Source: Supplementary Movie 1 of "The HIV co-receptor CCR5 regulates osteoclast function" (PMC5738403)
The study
The authors ask whether the chemokine receptor CCR5, also an HIV co-receptor, has a role in osteoclasts, the multinucleated cells that resorb bone. They compare osteoclasts grown from bone marrow cells of wild-type and Ccr5-deficient mice, using M-CSF and RANKL to drive differentiation.

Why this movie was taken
It is the wild-type (Ccr5+/+) half of a pair; a separate movie shows Ccr5-deficient cells. Mature osteoclasts on a culture dish were infected with an adenovirus carrying GFP (green), which marks the cells rather than a particular structure, and were filmed from 24 h later at 37 °C by time-lapse fluorescence microscopy (×20 lens). The methods give one image every 10 min for 10 h; the file has 43 frames and no printed clock, so the exact span shown is unsure. Single panel. A white scale bar is drawn without a value; the matching figure states 100 µm, probably the same here. For analysis, the authors compared cell outlines 10 min apart.

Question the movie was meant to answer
How do the shape, outline and position of wild-type osteoclasts behave over time?

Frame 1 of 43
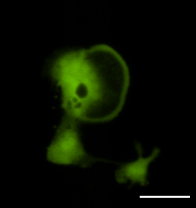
These are osteoclasts, bone-resorbing giant cells that form when M-CSF and RANKL drive marrow precursors of the macrophage lineage to fuse. On a dish, mature osteoclasts typically spread by building podosomes, short-lived actin adhesion cores linked to integrins, whose rings extend outward and settle into a belt at the cell edge (PMC1779809). Podosome turnover, regulated by Src, Pyk2 and Rho-family GTPases, lets that edge advance or retract; on bone, related structures form the sealing zone. The movie asks how wild-type cells reshape and move, as a baseline for cells lacking CCR5.

GFP fills the cytoplasm here, so its brightness largely reports cell thickness, not actin. The largest cell, roughly 150 µm across if the bar is 100 µm, is already polarised: a thick body lies to one side of a broad, very thin lamella bounded by a smooth, thicker rim, and a fainter, narrower fringe of thin cytoplasm skirts the rear. The smooth rim is where a podosome belt would be expected, though none is labelled. The dark holes in the body are probably vacuoles or gaps through the cell; the largest, over 20 µm, is too big for a typical nucleus, and free GFP usually enters nuclei.

A narrower bridge, about 35 µm wide, joins or overlaps a compact neighbour, and a thin tether runs from that cell to a small, branched one. Whether these contacts are cytoplasmically continuous cannot be told yet.

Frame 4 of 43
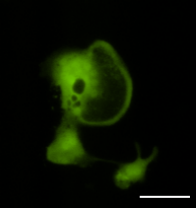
The large osteoclast is remodelling its front unevenly, with different stretches of one continuous edge advancing or pulling in. The concave stretch on the side away from the body fills out by roughly 15 µm, and the ends of the lamella push out by about 7-8 µm. The shoulder between them flattens and draws slightly inward, while its rim becomes broader and less sharply bounded. The advancing rim stays unbroken. In other osteoclast studies, podosome belts move this way because new podosomes assemble on the outer side as older ones dissolve inside, so the shoulder may be where that balance is shifting toward loss.

The rear margin barely moves, so this is reshaping rather than whole-cell migration. Thick cytoplasm withdraws from the lower lamella, and the persistent holes shift with it, which probably reflects internal flow or contraction.

The small cell withdraws its ruffled margin, thins its arms and swells a rounded lobe. Its tether survives, and the compact neighbour hardly changes.

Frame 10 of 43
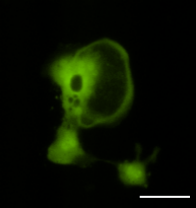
The large osteoclast is shifting its spreading toward the lamella's end farthest from the compact neighbour, while the near end becomes disorganised. The flank that had flattened, which I read as heading for loss, pushes out by about 15-18 µm, so that stall was temporary. Behind it, the rim extends around the shoulder of the thick body as cytoplasm there thins. Nearer the neighbour, the rim first bulges out, then broadens and loses its sharp outer boundary. A small, thin-floored pocket opens where the rim meets the body, so the rim seems to split in two. If a podosome belt lies here, it may be breaking or being replaced locally, but GFP cannot show this.

The largest hole persists and moves several micrometres away from the neighbour, while the small ones change size and arrangement, which fits vacuoles remodelling in moving cytoplasm.

The small cell draws in its swollen lobe and becomes compact; its arms persist and broaden slightly. The tether and the compact neighbour hold.

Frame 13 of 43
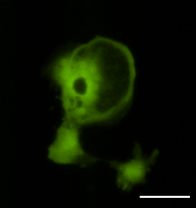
The large osteoclast keeps moving its spread area away from the compact neighbour: it advances the far end and flank of its lamella while drawing in the near end. The flank near the far end gains about 10 µm, and the rim pushes about as far around the shoulder of the thick body, uncovering more thin lamella. Near the neighbour, the pocket mostly closes by the next frame, so the rim's apparent split was brief rather than a lasting break. The rim there moves inward by about 8-10 µm while the membrane outside it gives up only about 4-7 µm, so a faint outer skirt widens. Adhesions may be reforming inward before the membrane follows, or the edge may have lifted out of focus.

The largest hole widens and shifts roughly 9 µm, obliquely toward the lamella and the neighbour, reversing its earlier drift; it probably follows local cytoplasmic flow.

The small cell reverses its compaction, extending a new ragged, granular protrusion on the side opposite its arms and a broader base at the tether. The compact neighbour barely changes.

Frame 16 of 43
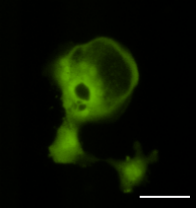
The large osteoclast is now losing spread lamella faster than it gains it, because thick cytoplasm flows back into the end near the compact neighbour. That corner fills in as the rim there blends into the body, and its faint skirt draws in several micrometres. This favours the membrane trailing an inner adhesive band, though GFP cannot exclude lifting. The far upper flank, which had been advancing, flattens from the middle of the interval: its rim moves roughly 7 µm inward and leaves a blurred margin outside, the same pattern seen earlier at the near end. Between these stretches the rim thickens and pushes out about 5-6 µm, and it also extends around the body's shoulder, where cytoplasm thins. Protrusion is thus local and short-lived, as expected if podosome gain and loss shift along the edge.

The largest hole becomes angular and moves about 12 µm toward the neighbour with the smaller ones, which supports bulk flow.

The small cell narrows its ragged protrusion to a tapered tip, while its tether base thickens.

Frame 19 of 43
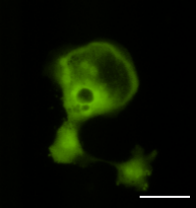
The large osteoclast is now contracting its lamella from both ends. At its far end, the main site of gain before frame 16, the outer edge pulls back by about 5-6 µm. The rim along the adjoining flank moves inward faster, by about 10-12 µm, than the faint membrane outside it, so the skirt widens. At the near end, the older skirt is largely drawn in and the margin beside the neighbour retreats about 10 µm. This order supports an inner adhesive band moving first with membrane following, although no podosomes are labelled. The flank between hardly loses ground, so the whole footprint shrinks by only about 4% while the thin floor loses about a fifth of its area: contraction here is mostly cytoplasm refilling the lamella.

Cytoplasm thins in the upper body and thickens beside the largest hole, suggesting redistribution toward the neighbour. The thinning reveals rounded GFP-rich bodies, probably nuclei, and small vacuole-like holes at the shoulder. The largest hole rounds up and approaches the smaller ones, which shift differently, so simple bulk flow no longer explains it all. The bridge to the neighbour narrows from about 35 to 30 µm.

The small cell replaces its tapered protrusion with several short, bleb-like ones; its tether survives.

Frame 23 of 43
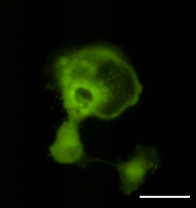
The large osteoclast has reversed polarity along its edge: it re-spreads the lamella end near the compact neighbour while its far end keeps withdrawing. Thick cytoplasm retreats toward the largest hole, and from frame 21 a crisp rim re-forms at the near end, advancing about 8 µm around a thin floor. Contraction there was therefore temporary, and the site probably rebuilt its adhesive belt. At the far end the rim moves roughly 10-15 µm inward beneath a persisting blurred skirt. Around the shoulder it first detaches as an inner arc, leaving rounded GFP-rich bodies outside it, then blurs by frame 23, as expected if a belt dissolves there. Two small lobes with a notch between them bulge from the outer flank, perhaps where cortex or adhesion is uneven.

The largest hole turns angular and seems to open toward a smaller one, suggesting vacuole fusion, though overlap is possible.

The small cell replaces its short blebs with a broad, thin fan away from the tether and an opposing blunt process. The compact neighbour rounds its base; the tether holds.

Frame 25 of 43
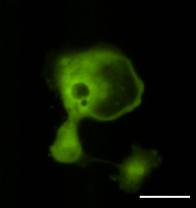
The large osteoclast is spreading again along most of its lamella, and the flank that had been withdrawing recovers its sharp edge. The near end advances about 5 µm with a crisp rim, and the concave stretch beside it fills out by roughly 8-10 µm, making the notch between the two lobes shallower. On the flank toward the far end, the rim moves outward by about 9 µm beneath a nearly stationary membrane, so the blurred skirt disappears and leaves one edge. Adhesions have probably re-formed closer to the membrane, so the inward shift there was reversible. The far end itself remains blurred and still draws in by 2-4 µm, and cytoplasm refills the thinned body behind it, veiling the rounded GFP-rich bodies.

The largest hole rounds up, moves about 8 µm away from the neighbour and separates from the smaller one by a clear cytoplasmic wall. This argues against the completed vacuole fusion suggested earlier; partial overlap or a temporary opening fits better.

The small cell turns its fan into a more ragged margin and extends a short process below the tether. Its two central bright bodies may be nuclei. The tether and compact neighbour hold.

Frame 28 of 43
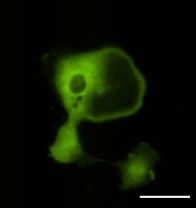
The large osteoclast has rebuilt one nearly continuous edge around its whole lamella, which now reaches its farthest toward the near end. At the far end the blurred skirt gives way to a crisp rim by frames 27-28 with little net advance, which fits adhesions re-forming at the membrane. The flank advances about 5 µm at its outermost point, and the notch between the two lobes fills by roughly 10 µm. Thick cytoplasm withdraws from the lamella into the body, leaving a larger thin floor. The unlabelled podosome belt has probably closed, since rim and outer edge now coincide.

The largest hole drifts about 13 µm away from the neighbour, and its interior gains GFP signal. This favours a vacuole with cytoplasm above or below over an open gap, though out-of-focus light could contribute. Smaller holes emerge behind it.

The small cell withdraws its process below the tether, then raises GFP-rich ruffles or blebs along its edges. The tether holds, but the bridge between the large cell and its compact neighbour narrows to about 23 µm, from about 26 µm, as if it were being stretched or drawn apart.

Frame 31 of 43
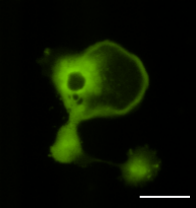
The large osteoclast shifts its spread area away from the compact neighbour again, as its two lamella ends continue to alternate. The far end advances steadily by about 10-13 µm and the adjoining flank by a similar distance, both with an unbroken rim that reaches further around the shoulder as cytoplasm there thins. The near end holds until frame 29, then its rim buckles inward by about 8-12 µm, broadening from a crisp line into a diffuse band, while the outer edge gives up about 4-8 µm. Adhesions probably weaken there while the far end keeps building new ones. At the rear, the faint thin fringe, present all along, pushes out by up to about 10 µm and carries bright, ruffle-like tips.

The largest hole loses its inner GFP haze, partly by frame 29 and mostly by frame 30, as if a thin cytoplasmic layer slid off a vacuole, though focus could contribute. The smaller holes pivot past each other without merging.

The small cell withdraws its fan and lower process, leaving a rounder outline with short spikes, possibly retraction fibres. The tether holds.

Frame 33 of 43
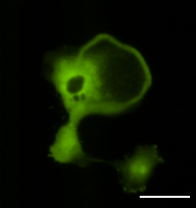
The large osteoclast keeps moving its spread area away from the compact neighbour, and the advance is now concentrated at the far apex of the lamella. That apex gains about 13 µm over two frames, outpacing the adjoining flank and leaving a shallow dip between them, while the outermost flank gains only about 5 µm. The rim also cuts further around the shoulder as thick cytoplasm clears behind it, so the adhesive belt probably lengthens there. Near the neighbour, the outer edge is drawn in by roughly 4-8 µm and the rim moves in about 10 µm as it becomes a broad band with a blurred outer skirt, the pattern seen in earlier retractions. At the rear, the bright-tipped ruffles withdraw, leaving a smoother, slightly smaller faint sheet.

The largest hole elongates and moves about 6 µm toward the smaller ones, which swing side by side without merging.

The small cell spreads again, raising a ring-like ruffle, then opposing protrusions with beaded edges. The tether persists but fades near this cell; the compact neighbour holds.

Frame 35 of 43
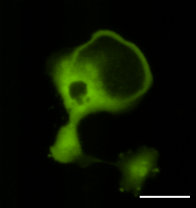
The large osteoclast is still extending its lamella at the apex and around the shoulder while drawing cytoplasm into the end near the compact neighbour. The apex gains another 7-8 µm and now bulges on both sides, with a small step beside the shoulder. There the rim sweeps outward by roughly 14 µm as thick cytoplasm clears behind it. The outermost flank gains only about 2 µm. Near the neighbour, the margin retreats about 6 µm and the floor behind it fills with thicker cytoplasm, so the rim merges into the body, as in the frame-16 retraction. The faint rear sheet also draws in several micrometres.

The largest hole moves about 12 µm toward the neighbour and meets a smaller one by frame 35, where the wall between them blurs. This could be vacuole fusion, but a similar contact reversed earlier.

The small cell loses most of its beaded fringe, leaving isolated bright tips, and raises a blunt knob above the tether. The tether, which had faded there, is again traceable to this cell.

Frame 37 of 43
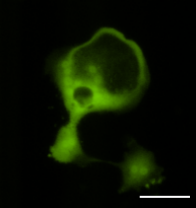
The large osteoclast splits its edge again: the apex and shoulder still spread, while the outermost flank joins the near end in retreat. The apex gains about 5 µm, sharpening its step with the flank, and the rim moves roughly 8 µm outward at the shoulder. By frame 37 the flank's rim has shifted about 12 µm inward but the faint outer edge only about 5 µm, so a skirt reappears. This repeats the rim-first retreat seen before, probably podosomes lost at the periphery and rebuilt inward. Cytoplasm leaves the upper body and thickens beside the neighbour, exposing rounded GFP-rich bodies along the rear and one stranded in the lamella, probably nuclei. The bridge to the neighbour has thinned to about 19 µm.

The largest hole moves about 14 µm and shares one tapered outline with the smaller one, whose area hazes over. Fusion is plausible, but the joint outline is no larger than the big hole alone before contact and overlying cytoplasm could hide a wall; another small hole flattens to a slit.

The small cell loses its upper lobe and knob, extends a faint sheet there and gathers bright tips on its far side. Its paired central bodies stand out more clearly, supporting two nuclei. The tether holds.

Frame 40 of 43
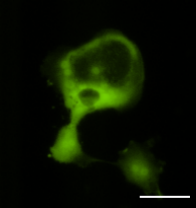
The large osteoclast is now contracting its whole lamella, as the retreat of the flank and near end spreads to the apex. The apex rim moves about 13 µm inward while its faint outer margin gives up only about 5 µm; rim and apex-flank step lose sharpness, mostly by frame 40. Along the outermost flank the outline retreats about 11 µm and the rim dissolves into a broad diffuse band, which fits podosomes being lost faster than they are rebuilt, though none are labelled. The near end draws in further and cytoplasm thickens beside the largest hole. Meanwhile the rear extends its faint sheet by several micrometres, so the cell may be starting to shift its protrusion there.

The largest hole rounds by frame 38 and moves about 13 µm toward the lamella. No clear wall reappears inside it, but its dark outline shrinks by roughly a quarter instead of growing and haze persists in one half. Vacuole fusion is therefore unproven: cytoplasm sliding over the hole, or overlap of two vacuoles, fits as well.

The small cell withdraws its lower point, then extends a tapered process on the side opposite the tether, which holds.

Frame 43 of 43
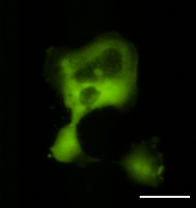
The large osteoclast ends the movie still contracting its lamella, while its rear builds a broader sheet beside the shoulder. The flank margin retreats about 13 µm and the apex about 6 µm. The thin floor shrinks faster, losing about a third of its area while the whole footprint loses about a tenth, and is enclosed by a wide, diffuse rim, with faint parallel bands in the flank skirt at frame 41. This fits an adhesive belt breaking up as cytoplasm refills the lamella, perhaps aided by contraction. The rear sheet spreads toward the shoulder by about 10 µm or more and gains a ruffled tip, supporting a partial shift in protrusion rather than collapse.

The largest hole loses its two-part shading by frame 42, then turns irregular. One fused vacuole could look like this, but the shading faded because haze spread across the hole, so overlying cytoplasm remains as likely.

The small cell withdraws its tapered process, gathers bright puncta into a thick ruffle or fold on its far side, and pulls its tether-side margin in by about 10 µm. The tether fades but remains.

Across the movie, this wild-type osteoclast repeatedly reshapes its edge with little net travel. Its bridge is still in place but less than half its starting width; whether CCR5 contributes needs the Ccr5-deficient comparison.

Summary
Osteoclasts typically hold their spread edge with a belt of short-lived podosomes, so local assembly and loss let it advance or retreat. GFP shows only the cytoplasm, so the belt here is inferred. At the stated 10 min per frame, 43 frames span about 7 h; the true span is unsure.

The large cell first spread at its far end and flank (frames 1-13, about 0-2 h). Cytoplasm then refilled the near end and the lamella contracted from both ends (frames 14-19, to about 3 h). The near end re-spread while the far end withdrew (frames 20-23), and a nearly continuous rim had re-formed by frame 28 (4.5 h). The lamella reached its greatest extension around frames 35-37 (about 6 h), its flank roughly 45 µm beyond its start, then contracted through frame 43 while the thin sheet at the rear, present from the start, enlarged. The small cell cycled through lobes, fans, blebs and ruffles. The compact neighbour changed least.

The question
Partly answered. This wild-type osteoclast continually reshapes its outline: separate stretches of one edge advance and retreat, often reversing within a few frames (1-13, 16-19, 23-28, 31-35, 37-43). Its position changes less. The body and neighbour remain near their starting places, and the centre of the cell outline ends only about 15-20 µm from where it began. The flank gains about 45 µm by frame 35 but keeps only about 15-20 µm by frame 43, and the near end loses roughly 25 µm. This is therefore active remodelling with a modest shift, not sustained migration. One large cell cannot represent all wild-type osteoclasts: its two companions behave differently. The single cell in the paired Ccr5-deficient movie also reshapes, and by outline is no less mobile if scale and interval match, so a role for CCR5 needs measurements from many cells.

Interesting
The two lamella ends alternate. The near end is most extended around frames 7 and 27, the far end around frames 14 and 37, so each cycle takes about 20-23 frames (roughly 3.5 h) and the far end lags by about 1-1.5 h. Thick cytoplasm and the largest hole swing toward the neighbour as the near end retracts. Contraction is mostly refilling: from frame 37 the footprint loses about 10%, the thin floor about 40%. The alternation is clear, but two cycles cannot establish a true rhythm; longer filming would test it.

Retreat often begins with the inner rim, leaving a blurred membrane skirt that later withdraws (frames 10-19, 37-40) or disappears as the rim re-advances (25). Podosomes may rebuild inward before membrane follows. The pattern is convincing, the mechanism moderately so; LifeAct and paxillin imaging by TIRF would test it and exclude focal lifting.

The bridge to the compact neighbour narrows from roughly 35 to 15 µm, steadily from about frame 15. It could be stretching, incomplete fission or separation of touching cells. Mouse osteoclasts on plastic can divide through thinning cytoplasmic bridges (PMC3349023), but no break is seen here. Photobleaching one side would test continuity; longer filming would test separation.

The largest hole grows from about 24 by 30 µm to about 36 µm across by frame 31, before it meets a smaller hole (frames 35-37); its dark area then shrinks rather than grows. Growth is clear and may reflect fluid uptake or flattening, but vacuole identity is only probable and fusion unproven. Membrane dye, fluid-phase dextran and confocal z-stacks would distinguish vacuole, gap and overlap.

